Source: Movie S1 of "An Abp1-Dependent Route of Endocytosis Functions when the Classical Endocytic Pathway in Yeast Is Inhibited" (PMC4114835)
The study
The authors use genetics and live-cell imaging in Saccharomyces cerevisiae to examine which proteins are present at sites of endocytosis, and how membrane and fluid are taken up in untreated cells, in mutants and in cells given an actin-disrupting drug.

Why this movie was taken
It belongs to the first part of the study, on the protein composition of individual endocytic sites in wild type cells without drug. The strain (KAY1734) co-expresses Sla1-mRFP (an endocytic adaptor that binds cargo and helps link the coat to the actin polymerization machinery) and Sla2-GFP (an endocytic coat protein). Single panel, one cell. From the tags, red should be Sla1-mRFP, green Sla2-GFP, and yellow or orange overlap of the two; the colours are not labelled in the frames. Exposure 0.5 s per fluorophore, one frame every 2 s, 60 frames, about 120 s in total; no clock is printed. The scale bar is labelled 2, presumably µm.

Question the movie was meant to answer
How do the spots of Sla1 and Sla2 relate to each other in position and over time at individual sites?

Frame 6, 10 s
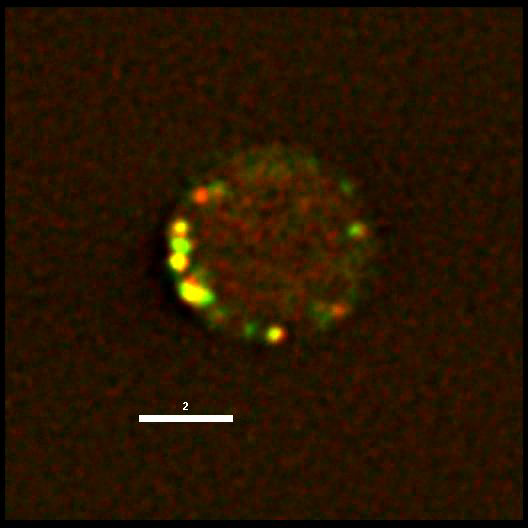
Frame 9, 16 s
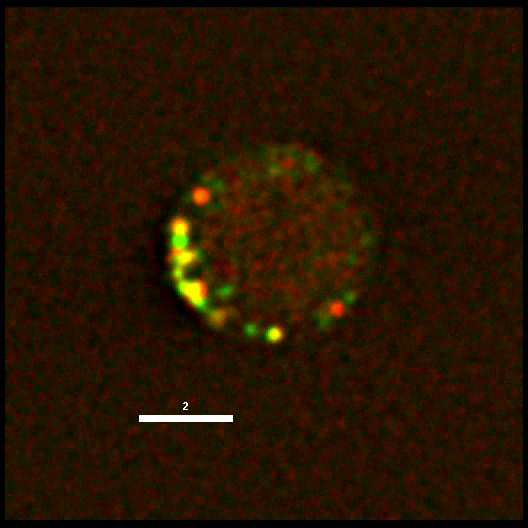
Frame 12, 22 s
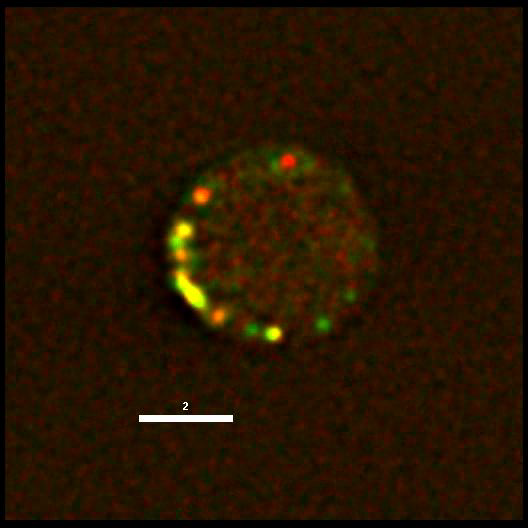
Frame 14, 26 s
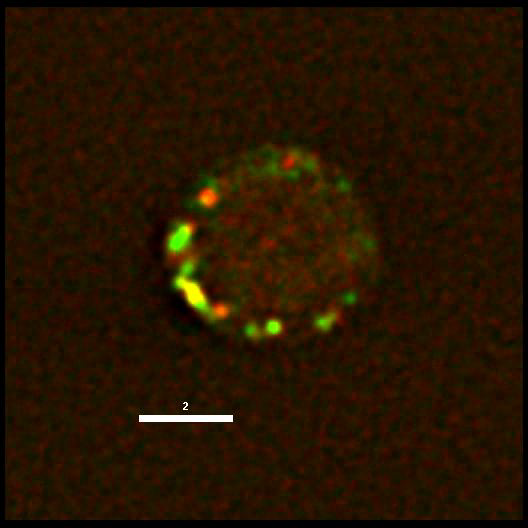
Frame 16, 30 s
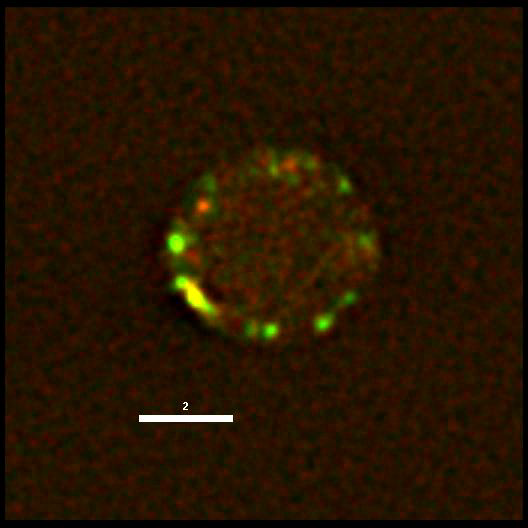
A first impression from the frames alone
Sla1-dominated sites persist, and some seem to internalize, with very little Sla2. Seen: compact Sla1-mRFP spots with little Sla2-GFP last many seconds at three separate cortical places: lower opposite flank about 8-20 s, top pole about 20-30 s and again 34-46 s, beyond the arc about 10-30 s. The flank spot shifts almost 0.2 µm inward before it disappears, and the second top-pole spot edges about 0.1 µm inward. Known: Sla2 usually arrives before or with Sla1, and it couples membrane to actin; without Sla2, coats generally fail to move in. A coat moving inward with almost no Sla2 is therefore unexpected. Inference: the cell may use a low-Sla2 coat, with few Sla2 molecules or another linker such as Ent1 carrying the force. mRFP bleaching works against these spots, so it cannot create them. Sla2 below display threshold remains the main alternative.

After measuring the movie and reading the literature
Yeast uptake sites rich in Sla1, Sla2-poor
In one yeast cell, 3 of 15 trackable membrane-uptake spots shine brightly for the adaptor Sla1 but show little or none of its usual partner Sla2 at their centre, and one of these clearly moves inward, although for the other two the missing Sla2 may simply be out of focus.

What cannot be tested comes first. There is one cell, one movie with both proteins, no raw data, no z-stack, no swapped tags, and no actin or Ent1 marker. The proposed low-Sla2 mechanism is therefore untested.

Sla2 links membrane to actin and normally arrives before Sla1. I tracked 15 Sla1 sites outside the crowded arc. Three of 15 have very little Sla2 at their centre: the flank and two at the top pole. Two of 15, including the spot beyond the arc, have reduced Sla2. The other ten look ordinary.

The flank site is the strongest. Sla1 is bright while Sla2 barely exceeds the uneven rim. Its Sla2 is 9-19% of a control spot, depending on the baseline, against 78% for Sla1. It then moves about 0.2 µm inward while the control stays still; the last position is near noise. Whether its faint green belongs to the site is unresolved: correlation with red falls from 0.73 to 0.50 after detrending and 0.14 by frame differences.

The spot beyond the arc contains a clear, centred Sla2 spot, so "very little Sla2" is wrong there.

The pole spots have almost no central green, 2% and 7% of control, but a wider disc holds 40-45%. At pole 1 the surrounding green rises and falls with red (r = 0.82, unchanged by detrending), and none of 38 other rim positions matches this. A control spot shows the opposite pattern. This suggests Sla2 blurred out of focus. Against it, the ring is uneven and pole 2's ring partly precedes its red spot and exceeds the pole background in only 3 of 7 frames. Simulated JPEG compression made no such dip.

Bleaching works against these spots, and the lateral colour offset is about 20 nm.

The source paper's Figure 1A shows sites with both proteins and with Sla2 alone, and concludes that composition varies. The reverse class is not mentioned in what I read. Published averages show unimodal trajectories, which speaks against a distinct class; Sla2 lifetimes vary between mother and daughter. What remains new is small: one moving Sla1-rich, Sla2-poor site out of 15 in one cell. Swapped tags, simultaneous channels, z-stacks and an actin marker would decide it.

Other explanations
1. Defocus or axial colour offset hiding Sla2. Poles about 0.6, flank about 0.15. For: see (c). Against: pole 2 raw ring correlation only 0.32-0.46 and its ring partly precedes the red spot (contrast up to 20 in frames 6-14); ring contrast beats the 99th percentile of other pole positions (14.7) in 4 of 5 frames at pole 1 but only 3 of 7 at pole 2, and was 15.2 once at pole 1 before red appeared; the ring is uneven by sector (2-34 at pole 1, -6 to 28 at pole 2); in-focus green-only spots show no clear matching red ring.
2. Low-Sla2 coat pulled in by another linker such as Ent1. For: flank shift with little Sla2. Against: neither Ent1 nor actin imaged; residual Sla2 could suffice. About 0.15, untested.
3. Sla2 wholly absent at the moving flank site. The green excess there is 0-57 grey levels per frame depending on frame and baseline; cannot be excluded. About 0.15.
4. Codec or display artefact. A JPEG simulation gave flat green (38-43) under a red spot and no dip; the real codec is untested. About 0.1.
5. Bleaching. Red 99.5th percentile falls from 255 to 119 while green stays at 216-255 (saturated at the top); this works against red-only spots. Rejected.
6. Lateral misregistration or sequential exposure. About 1 px offset; the spots last about 10 s or more. Rejected.

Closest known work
Nearest: PMC4114835 (source, opened). Same cell and movie, same idea of varying composition; reports the reverse case, Sla2 without Sla1. Left as new: the Sla1-rich, Sla2-poor direction, with one moving example.
PMC4357291 (opened at passages): about 40 Sla2 and 90 Sla1 molecules; Sla2 drops 2-3 s before scission, Sla1 already during invagination; unimodal trajectories without substantial heterogeneity. This speaks against a distinct class.
PMC11451990 (opened at passages): Sla2 lifetimes differ strongly between mother and daughter, Sla1 regular. The proteins vary independently, but Sla2 is long-lived, not missing.
PMC8628263 (opened at passages): Sla2 precedes Sla1; Sla2 and Ent1 bind actin redundantly; sla2 deletion uncouples. Bears on the linker only.
PMC7218409 (opened at passages): coat proximities by FRET, no per-site ratios.
PMC8129110 (opened, search words gave no match; abstract seen): Sla2-Ent1 membrane anchor.

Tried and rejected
Bleaching, lateral channel shift and drift as causes. JPEG chroma loss as cause of the dip, by simulation. One red-only class covering all reported places: ratios differ. A green ring at the flank: absent. My earlier use of flank r = 0.68 as sign of residual Sla2: weakened by detrending and frame differences. Ten literature searches found no report of such sites in wild type; the older Sla1-Sla2 interaction paper was not found in the open collection.

